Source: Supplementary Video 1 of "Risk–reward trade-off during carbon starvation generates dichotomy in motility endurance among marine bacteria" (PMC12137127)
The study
The authors grow marine bacterial isolates in carbon-rich marine broth, wash them into medium without carbon, and use video microscopy and cell tracking to measure how the cells move before and during about 2 days of starvation.

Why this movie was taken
It is an example of the condition before starvation. It shows Vibrio splendidus strain FF-500 in carbon-replete medium (50% marine broth). Cells are unlabelled and imaged by phase contrast with a ×20 objective, mid-plane in a chamber 1 mm thick. Tracking was done after subtracting the median image of the video. The coloured lines and numbers appear to be the tracks and their identity numbers; the caption says only that cells are tracked, so the colours are not stated to report anything. Single panel, 0.65 mm × 0.65 mm. Recorded at 25 frames per second and shown in real time; no clock or scale bar is printed. Any drift visible was subtracted only later, before trajectory analysis.

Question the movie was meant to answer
How do cells of this strain move, and how fast, while carbon is available?

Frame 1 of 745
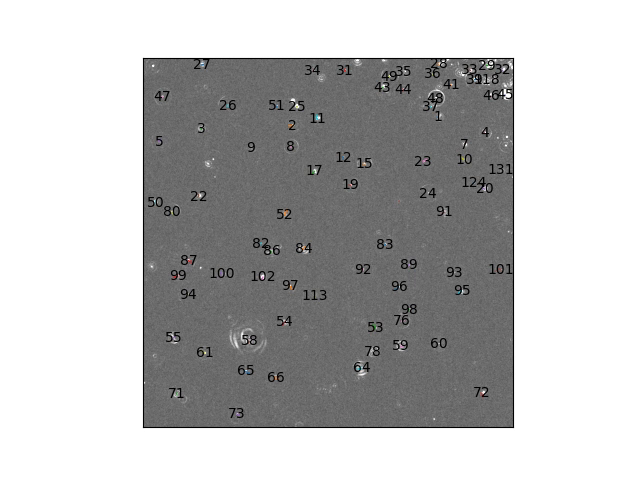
Each tracked spot is probably a single *Vibrio splendidus* cell, a small rod suspended in rich medium and free to swim in three dimensions. In other vibrios, a sheathed polar flagellum pushes the cell forward, and reversing the motor makes it back up; a flick of the flagellum when forward swimming resumes then reorients the cell. Sodium ions flowing inward turn that motor, and respiration of carbon compounds helps maintain the gradient by pumping sodium back out. The amino acids and peptides of marine broth should therefore keep the motor well powered. FF-500 probably works the same way, but its flagella are too thin to see here. The experiment measures speeds and paths in this fed state, as the baseline for starvation. Filming mid-chamber, about half a millimetre from the upper and lower walls, largely excludes the circling and trapping that surfaces cause.

At this moment the population is dilute, with dozens of cells spread across the field. Sharp points are cells near focus; faint rings are probably cells above or below it, so swimmers can enter and leave view. Brighter bodies crowded in one corner and a large ringed object could be clumps or particles. Tracks have barely begun, so this frame cannot yet distinguish swimming from Brownian motion or drift.

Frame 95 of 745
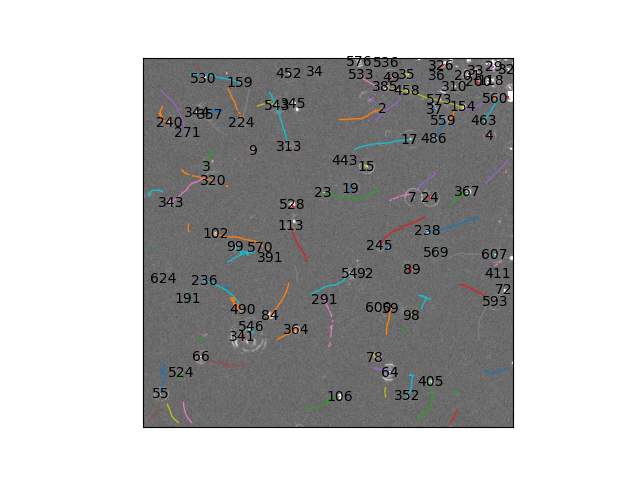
Many of the cells are actively swimming. Cells 2, 17, 23 and 72 each travel about 160–185 µm in 3.8 s, or 43–49 µm/s across the image plane; cells 84 and 113 manage about 35 µm/s. Because they move in different directions, flow cannot carry them all. At this scale viscosity stops a cell almost instantly when thrust ends, so these sustained runs mean the flagellar motors keep turning, probably on a sodium gradient that respiration of broth carbon renews.

Spots 9, 15, 19, 24 and 89 shift only 6–10 µm, all in nearly the same direction, as expected for non-swimming cells or particles carried by about 2 µm/s of drift. Motility is therefore not universal among tracked objects.

Most paths are straight or gently curved, while a few bend sharply, perhaps at reversals or flicks. New track numbers accumulate quickly, consistent with swimmers crossing the thin focal layer, although broken tracks also add numbers.

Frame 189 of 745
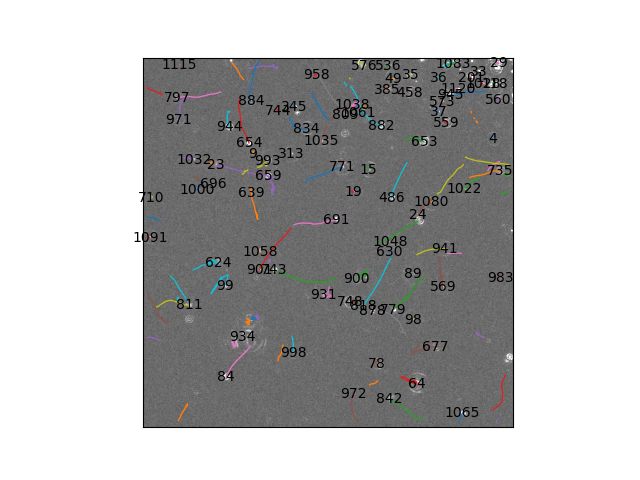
The cells hold a steady swimming speed, so motor power is not running down over these seconds. Cell 84 covers another 130 µm in 3.8 s, about 35 µm/s as before, and cell 23 averages about 52 µm/s. Neither reverses visibly, although their paths bend gently; rotational Brownian motion alone could bend a run this way.

Cells differ more in how often they turn. Cell 99 moves quickly between turns but doubles back, so its net progress is only about 19 µm/s. Cell 639 backs up along nearly the same line. That suits reversal of a single polar motor, probably triggered when the phosphorylated chemotaxis protein CheY binds its switch. Flicks cannot be resolved. Frequent reversal keeps a cell local, whereas long runs disperse it through the medium.

Spots 9, 15, 19 and 89 still only drift, at roughly 1–2 µm/s, which supports their being non-swimmers or particles. New track numbers keep appearing rapidly, so turnover through the focal layer continues.

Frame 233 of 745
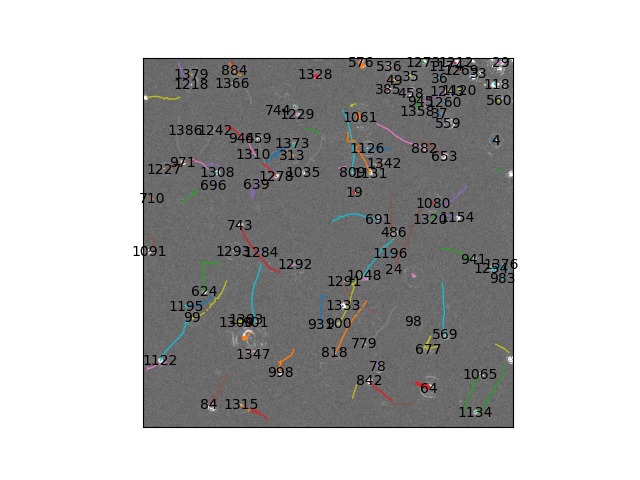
Turning in fed cells redirects a swimmer without noticeably slowing it. Cell 624 backs up about 28 µm over the line it came in on, then turns roughly 90° and swims some 50 µm away, at about 45 µm/s on both legs. A reversal followed by a sharp turn is the order that run-reverse-flick swimming gives: in *Vibrio alginolyticus*, switching to backward swimming turns the track by about 180°, and switching back to forward bends it by about 90° on average (PMC4640873). The flick itself is unresolved here. Cell 639 instead shuttles back and forth over roughly 35 µm, reversing at least twice in 1.8 s and gaining little ground. Cell 99, which had doubled back earlier, now runs at about 46 µm/s, so the same cell can alternate between local turning and dispersal.

Other cells hold long runs: 743, 818 and 901 cover 53–55 µm/s, and 84 still swims near 33 µm/s. This steadiness fits a well-maintained ion gradient.

The swimmer now numbered 24 travels at about 59 µm/s, but it is not a resting cell that started its motor. It swam in as 463 and took the number while crossing the resting object, which stays in place as 1080. Spots 19, 78 and 98 only drift.

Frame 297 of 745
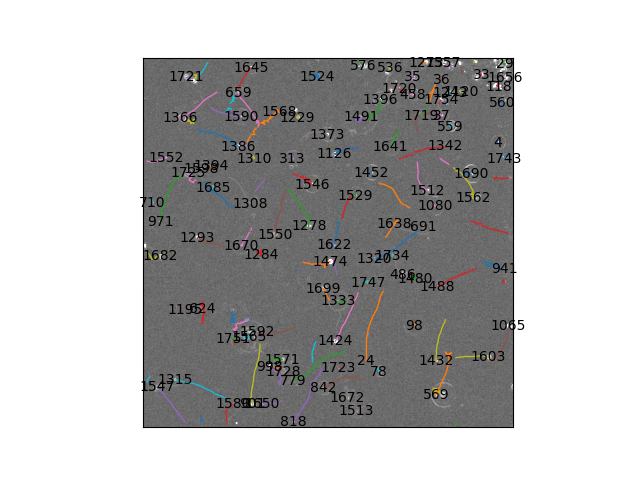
Well-fed cells combine persistent thrust with occasional changes of motor direction. Cell 624, which had backed up and then made a near right-angle turn, runs on at about 45 µm/s for some 50 µm, then backs up about 30 µm along almost the same line at roughly 40 µm/s, and by the end has started forward again. Backing up, turning by roughly 90°, running and then reversing by nearly 180° is the order expected from run-reverse-flick swimming in other vibrios, where only the return to forward swimming produces a flick. One cell seen in projection cannot establish that pattern here.

Other motors sustain uninterrupted runs: 818 and 901 hold about 55 µm/s and cell 24 about 65 µm/s for 2.6 s. Cell 1474 manages only about 24 µm/s, so speed varies between cells, although swimming obliquely to the focal plane would also lower its measured speed.

Cell 84 leaves across the field edge, while 743 vanishes mid-field after swimming at about 53 µm/s, probably by leaving focus. Spots 78 and 98 still only drift.

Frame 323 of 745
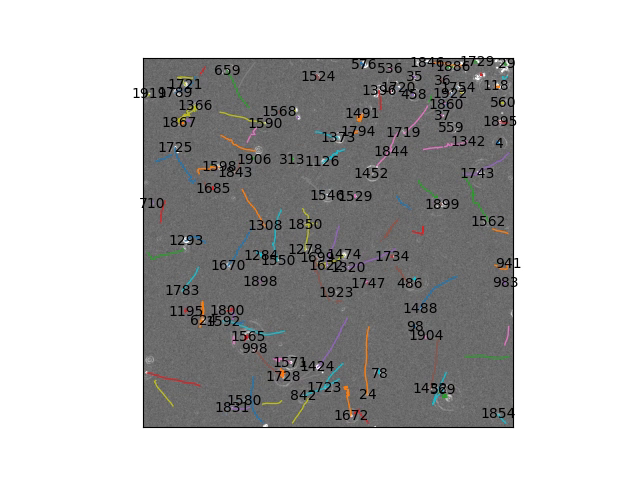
Fed cells can reverse repeatedly without losing thrust. Cell 624 travels about 30 µm along the path it has already used, in roughly 0.7 s, then starts back the other way, and its successive passes almost overlap. That weakens a strict run-reverse-flick reading: a large flick at each return to forward swimming should send the cell onto a new line, as its earlier right-angle turn did. Small flicks, or flicks tilted out of the focal plane, remain possible.

Most neighbours are not reversing. Cells 1308, 1550, 1562 and 1424 run at about 45–53 µm/s and cell 24 at about 58 µm/s, so 624's local shuttling probably reflects its own motor switching rather than a shared cue. Cell 1488 bends its path by several tens of degrees yet averages about 48 µm/s, again redirecting without an obvious loss of speed.

Cell 1474 remains slow, near 26 µm/s; its ragged track may be position error from its blurred image rather than body wobble. Spots 78 and 98 shift only a few micrometres.

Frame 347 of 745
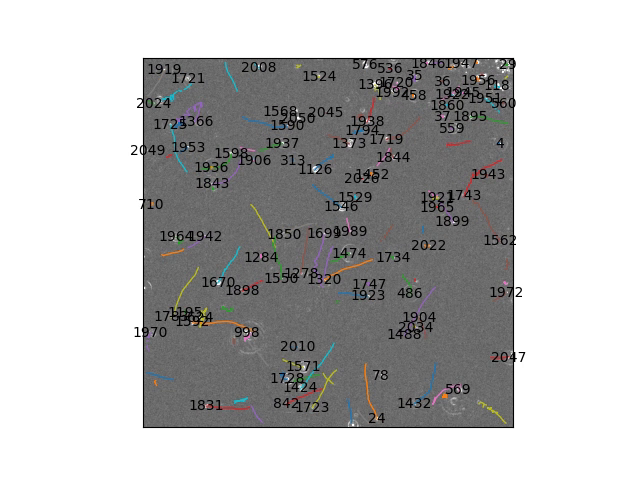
Cell 624's motor reverses again, and the cell still stays close to its own track. It swims about 20 µm farther along its return leg at roughly 40 µm/s, then reverses and comes back within a few micrometres of that leg; both legs slant by only some 15° from its earlier shuttling line. A large flick is again absent.

Cell 1366 does what 624 does not. Still backing up over its incoming path at first, it turns by roughly 140° and moves off on a new line at about 50 µm/s, so thrust recovers quickly. Retracing followed by a sharp turn suits a reversal and then a flick, though tilting out of plane could mimic the second turn. Frequent turns keep this cell within a few tens of micrometres, while 1424, 1488 and 1592 disperse at about 50–57 µm/s. Cell 24 slows in projection to about 48 µm/s as its path curves, possibly because it tilts out of plane.

Cell 1474 now barely advances and its image is a broad ring. It has probably moved along the optical axis, so its low speed need not mean a weak motor. Spots 78, 4 and 313 barely move.

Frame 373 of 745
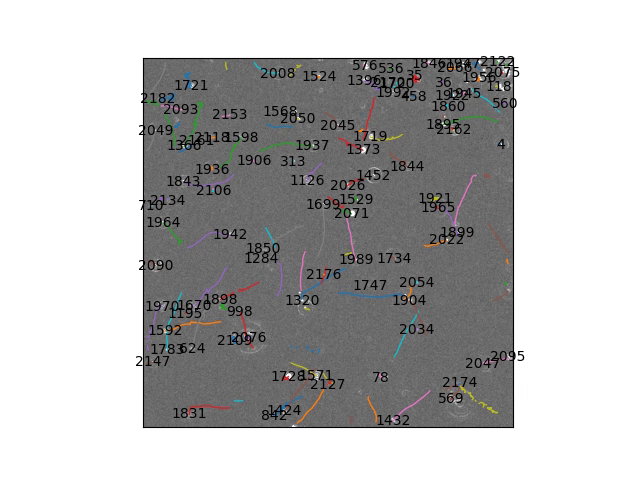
Cells that had been turning on the spot now switch to dispersal, so frequent reversal appears to be an episode in a cell's swimming rather than a fixed trait. Cell 624, after repeated shuttling, makes a nearly straight run of about 55 µm in 1.04 s, away from its shuttling area. Cell 1366 likewise leaves its cluster of sharp turns and covers about 47 µm. Both motors have probably held one direction for longer. Random switching could produce this, as could a change in CheY phosphorylation, and nothing here points to a chemical cue.

The interval between reversals changes while thrust is maintained: 1670, 1843, 1937, 1989 and 1699 swim at about 49–56 µm/s along different headings, and 624 and 1366 at about 53 and 45 µm/s.

Cell 1474's track ends soon after its image broadened, supporting movement out of focus. Cell 24 has left across the field edge, while 1488 is lost mid-field. Spots 4, 78, 313 and 1284 scarcely move.

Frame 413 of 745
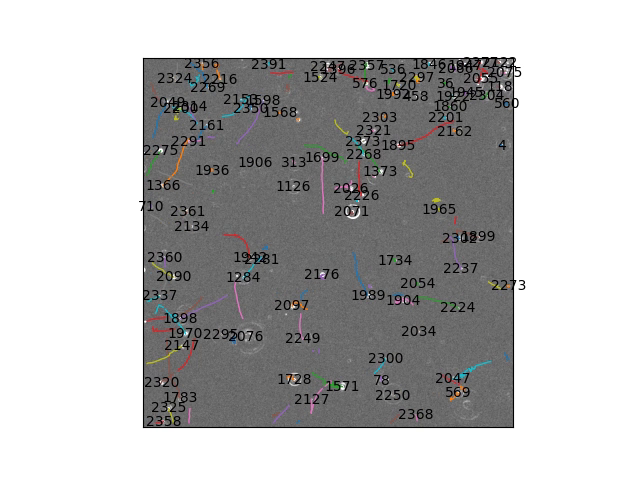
The fed cells sustain dispersal runs with no sign of motor fatigue. Cell 1366 extends its departure for another 80 µm at about 50 µm/s, and 624 continues at about 50 µm/s until lost mid-field, probably out of focus. Cells 1699, 1895 and 1898 also swim at 49–54 µm/s on different headings. Cell 1942 instead curves smoothly by roughly 60–70° at about 35 µm/s. Without a cusp or stall, a motor reversal is unlikely; rotational diffusion, uneven thrust or an oblique three-dimensional path could contribute.

Objects 2071 and 1728 barely move sideways, yet their images spread from bright spots into rings within about 1 s, far faster than an idle cell would sink. They are probably swimming along the optical axis, where projected speed misses motion.

Track 1284 seems to start swimming, but a blurred swimmer drifts onto it and carries its number away, and new track 2281 marks the object left resting in the old position. No idle motor need have started.

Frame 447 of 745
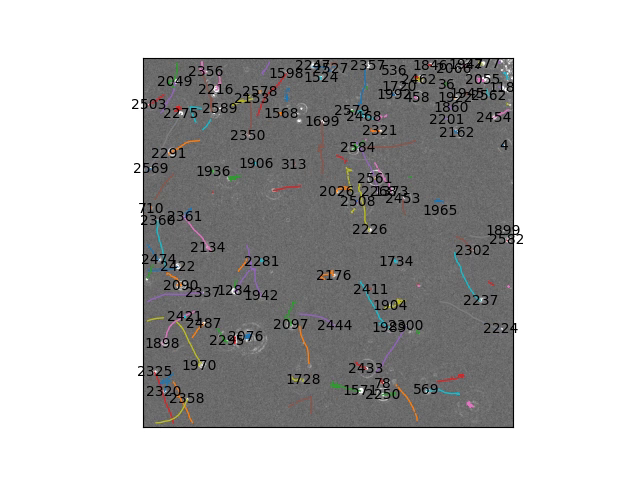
Fed cells can keep one propulsion mode for several seconds. Cell 1699 adds about 65 µm at 48–50 µm/s, making over 160 µm of nearly straight path, so its motor has probably not switched direction throughout. Cells 1895, 1989, 2237 and 2337 swim at about 49–55 µm/s on different headings, which points to self-propulsion rather than a current.

Cell 2358 instead bends smoothly through perhaps 60–70° in 1.4 s at about 42 µm/s, without a cusp. That is a large bend for rotational Brownian motion alone, so off-axis thrust or a helical path seen in projection may contribute; walls are too distant to explain it. Cell 1942 straightens and averages about 50 µm/s, so its earlier 35 µm/s may reflect an oblique path, though crossing tracks make its identity uncertain.

Cell 2071's ring widens, fades and is lost, supporting motion along the optical axis. Spots 313, 1734 and 1965 barely move.

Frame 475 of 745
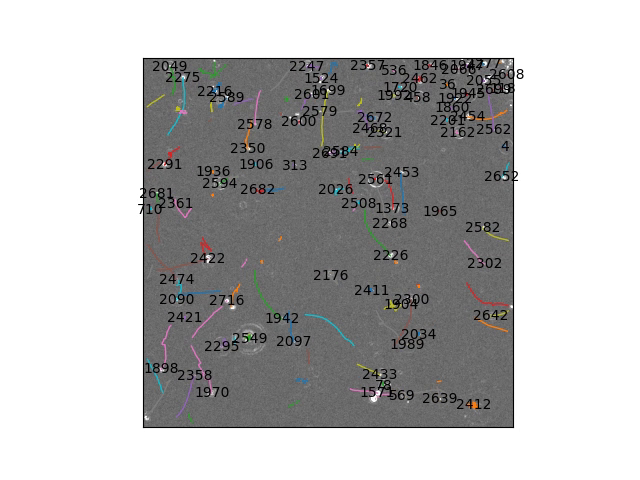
Fed cells again use both modes side by side: long uninterrupted runs, and motor switching that keeps a cell in place. Cell 2176 swims about 16 µm, then from roughly mid-interval backs up about 20 µm along nearly the same line, at 30–35 µm/s each way. That suits a reversing flagellar motor. Its recent track also has a sharp bend before this leg, the order run-reverse-flick would give, but one projected path is weak evidence. Cell 2361, after a hairpin turn, covers about 35 µm and then, in the last fifth of a second, begins to back up along its own line.

Cell 1699 meanwhile adds another 55 µm at about 49 µm/s, taking its nearly straight run past 200 µm. Cells 1942, 1970 and 2226 hold 47–53 µm/s.

Cell 2358 now swims fairly straight at about 38 µm/s, so its earlier bend was temporary, which weakens constant off-axis thrust as the cause. Cells 2444 and 2237 bend by perhaps 40–60° while still moving at about 53 and 45 µm/s, before their tracks end. Spots 313, 1906 and 1965 barely move.

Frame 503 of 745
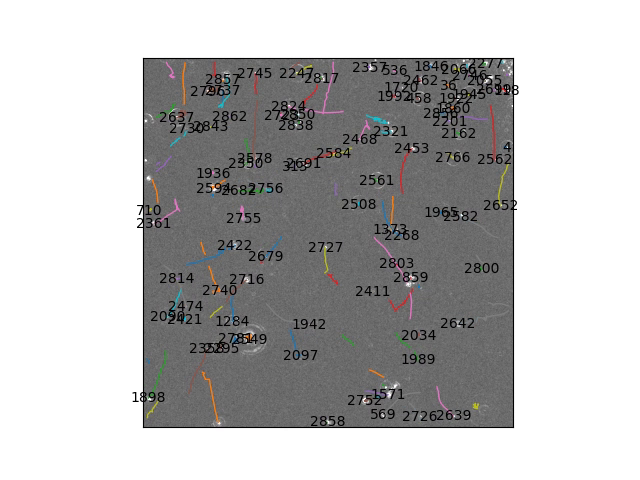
Turning again gives way to dispersal at full speed, so switching the motor does not seem to drain its power. Cell 2361 finishes backing up, almost 20 µm in all over its incoming path at about 30 µm/s, then turns by some 55° and leaves on a new line at roughly 55 µm/s. Backing along its own track and then departing on a new heading is the order run-reverse-flick gives, although the flick is unseen and tilting out of plane could exaggerate or hide part of the turn.

Cell 2176 loses its number, and 2727 appears about 10 µm away, beside the same zigzag. If this is the same cell, it too has stopped reversing: it gains about 40 µm in 1 s along a nearly straight line.

Cells 1898, 2358 and 2422 run at about 45–50 µm/s on different headings. Cell 1699 exits the field still at about 50 µm/s, ending a nearly straight run of roughly 300 µm in 6 s. Cell 1942 bends smoothly by some 45° at about 43 µm/s. Spots 313, 1965 and 2034 barely move.

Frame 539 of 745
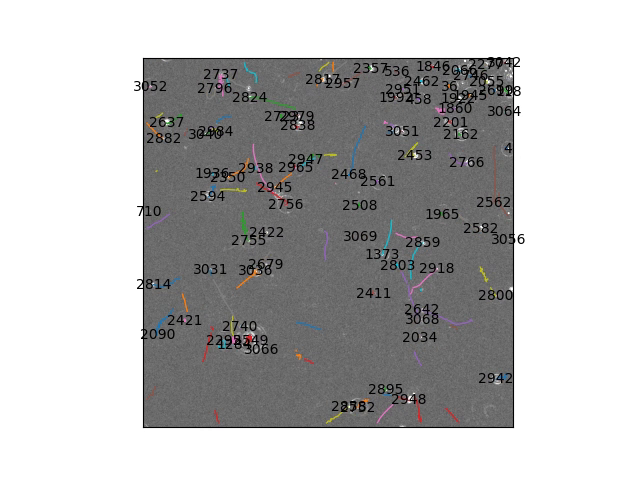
The motor's output does not always look the same across a turn. Cell 2453 swims about 12 µm farther at over 40 µm/s, then doubles back about 20 µm along its line of approach at only some 28 µm/s, and near the end turns roughly 80° off that line and slows further. The hairpin and then the sharp turn suit a reversal followed by a flick, but this qualifies my earlier statement that turning causes no noticeable slowing. The cell's image stays sharp throughout, so weaker thrust is likelier than a steep tilt out of the focal plane.

The wider population gives no sign of losing power. Cells 2562, 2740, 2642 and 2859 swim 65–75 µm in 1.44 s, at about 45–52 µm/s on different headings, and 2422 extends its run at 42 µm/s. Cell 1373 holds a straight path at only about 32 µm/s.

Cell 2727 runs on for about 20 µm at about 44 µm/s, then stops advancing and is lost, through either a turn or loss of focus. Spots 1965, 2034, 2411 and 2508 shift only a few micrometres in a shared direction, consistent with drift.

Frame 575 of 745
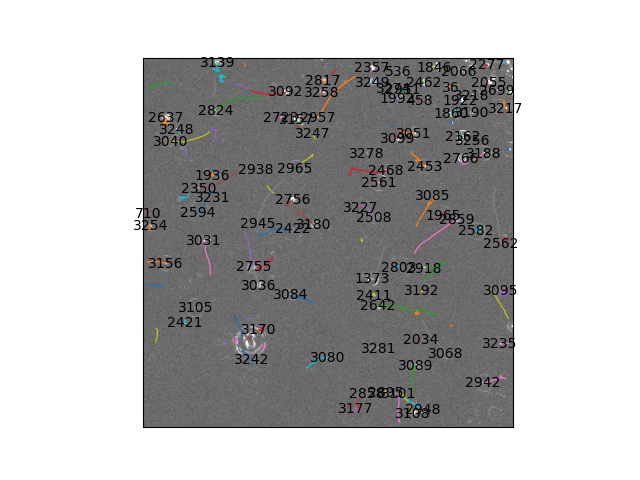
Cell 2468 gives another clear run-reverse-flick candidate. It ends a long, gently curved run, backs up about 15 µm along the same line within roughly 0.4 s, then departs at a near right angle and covers almost 60 µm at about 49 µm/s. In other vibrios, the motor's return to forward rotation buckles the flagellar hook and produces that second turn. The flagellum is unseen here, so the mechanism remains inferred.

Cell 2453 keeps to the new line it took after its two turns, with small kinks, but nets only about 18 µm/s, so its slowness outlasts both turns and is not peculiar to backing up. Cells 2642, 2859, 2562 and 2945 meanwhile hold about 48–53 µm/s on different headings. Cell 1373 stays near 31 µm/s, as it has for about 5 s. A 50 µm/s swimmer slanted enough to look this slow would have travelled almost 200 µm along the optical axis in that time and probably been lost, so a genuinely weaker swimmer is likelier.

Resting spot 2508 seems to start swimming, but a bright swimmer crosses it and inherits the label, and number 3227 appears at the old position. Spots 1965, 2034 and 2411 only drift.

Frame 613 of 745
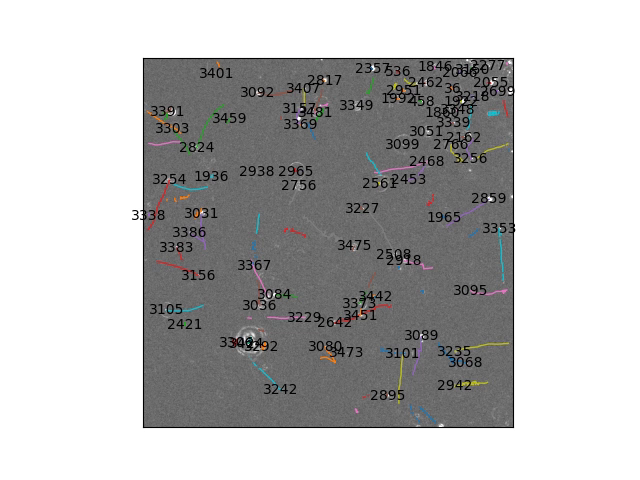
The cells continue to follow turns with sustained propulsion. Cell 2468 adds about 75 µm at 49 µm/s, extending its nearly straight departure to around 130 µm after the reversal and sharp turn. Its motor has probably kept one direction for more than 2.5 s, in line with a forward run after a flick, though the flagellum remains unseen. Cell 2453 still makes only about 23 µm/s in projection.

Cell 3180 progresses at about 53 µm/s despite a jagged track. Sideways jumps of several micrometres look too large for body wobble against a rotating flagellum, so position errors on a blurred image are likelier. Cell 1373 is lost near a broad ring, so its number may have ended through a crossing or loss of focus; its long stay in view still favours weak thrust over a steep oblique path.

Cells 2642, 3235 and 3242 run at about 49–53 µm/s on different headings, and 3254 reaches about 58 µm/s. Cell 2508 leaves while 3227 stays put, supporting a label swap; 1965 also hardly moves.

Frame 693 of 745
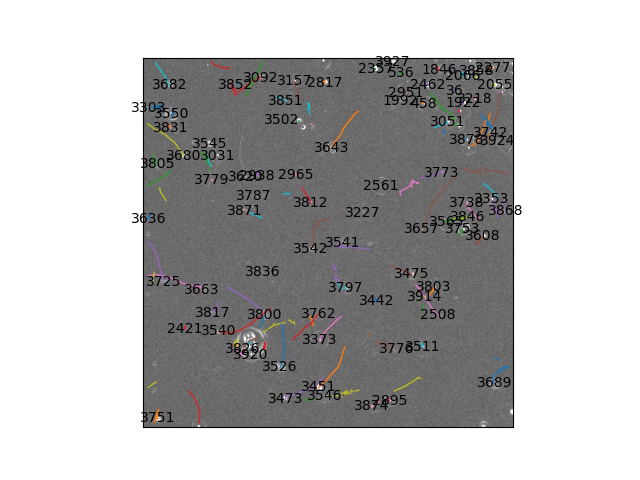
The same motor machinery still produces retracing, turning and long runs side by side. Cell 3475 runs at about 50 µm/s despite a jagged track, then backs up about 20 µm along nearly the same line and goes forward again over it at roughly 40 µm/s. That suits two motor reversals with no visible flick, though small or out-of-plane reorientation could be missed. Cell 3542 instead rounds a nearly right-angle bend without a cusp or loss of its 35 µm/s pace, which argues against a simple reversal; an oblique or helical path is possible.

Cell 2468 adds about 140 µm at 53 µm/s before leaving the field, extending its departure after the sharp turn to roughly 270 µm in over 5 s. Its motor has probably not switched. Cells 3451, 3473 and 3663 hold 42–52 µm/s, while 3373 keeps a slower 29 µm/s. Cell 2508 slows from about 50 to 20 µm/s, perhaps tilting out of plane. Spots 2938, 3227 and 2421 only drift.

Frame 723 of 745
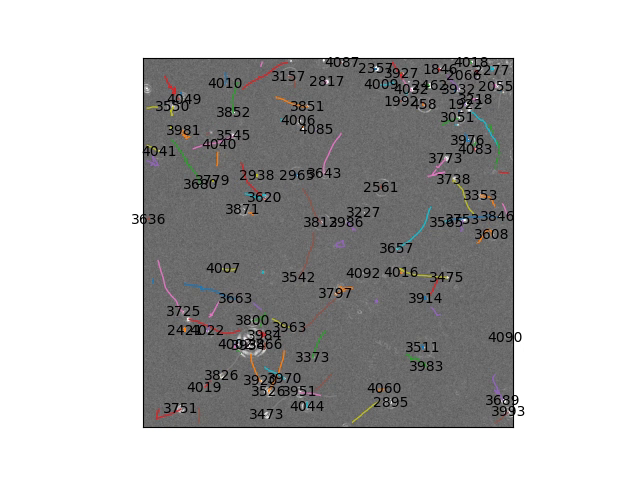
Cells that had been shuttling can again leave on sustained runs, so dispersal here means motor reversal has paused. Cell 3475, seen retracing its path at frame 693, now makes a nearly straight run of about 60 µm in 1.2 s, roughly 50 µm/s. Cell 3773 turns instead: already reversed as the interval opens, it backs up about 20 µm over its incoming line, then turns by roughly 145° and leaves at about 40 µm/s, some 35° off its original heading. That suits a motor reversal followed by a return to forward swimming with added reorientation, perhaps a flick, although its number drops out briefly after the second turn.

Cell 3542 runs on at about 46 µm/s after its smooth bend. Its earlier 35 µm/s was therefore more likely an oblique path than weak thrust. Cells 3657, 3663 and 3680 hold 47–50 µm/s on different headings, while 3373 keeps 29 µm/s along a straight line, a persistently slower swimmer in projection.

Cell 2508 is lost soon after slowing, supporting tilt out of focus. Spots 3227, 2938 and 2421 barely move.

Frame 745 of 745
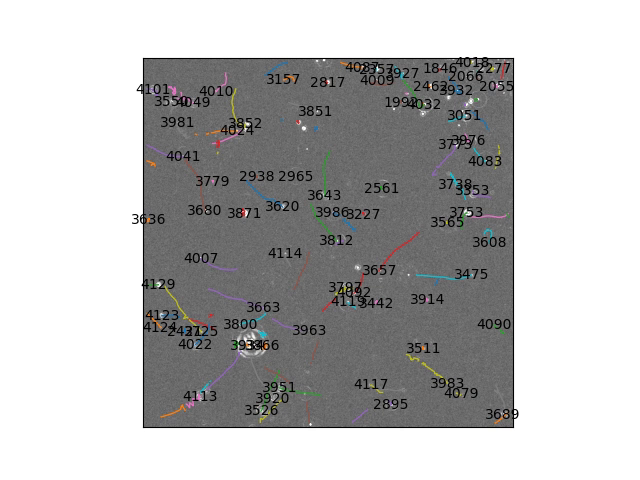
The fed cells end the recording as they began it, with strong thrust and individually timed reversals. Cell 3738 swims up about 13 µm, then backs down about 22 µm close to the line of its approach, at roughly 35–45 µm/s each way, as expected if one motor switches direction. Cell 3475, which was shuttling earlier, instead extends its run to about 100 µm at 50 µm/s. Cell 3773 keeps to its post-turn line at about 35 µm/s, so its turn led to real departure.

Cells 3657, 3663, 3680 and 3725 travel at about 53–59 µm/s on different headings, much like cells at the start. Over 30 s, the fed population therefore shows no sign of motor fatigue, probably because broth carbon keeps the ion gradient renewed; this movie measures neither the gradient nor starvation.

Cell 3608 slowly rounds a tight hook, perhaps a three-dimensional turn in projection. Cells 3373 and 3542 are lost mid-field, probably out of focus. Cell 3373 had held about 29 µm/s for over 5 s, long enough for a steeply slanted fast swimmer to leave view, so it is probably a truly slower swimmer. Spots 2938, 3227 and 2421 still only drift.

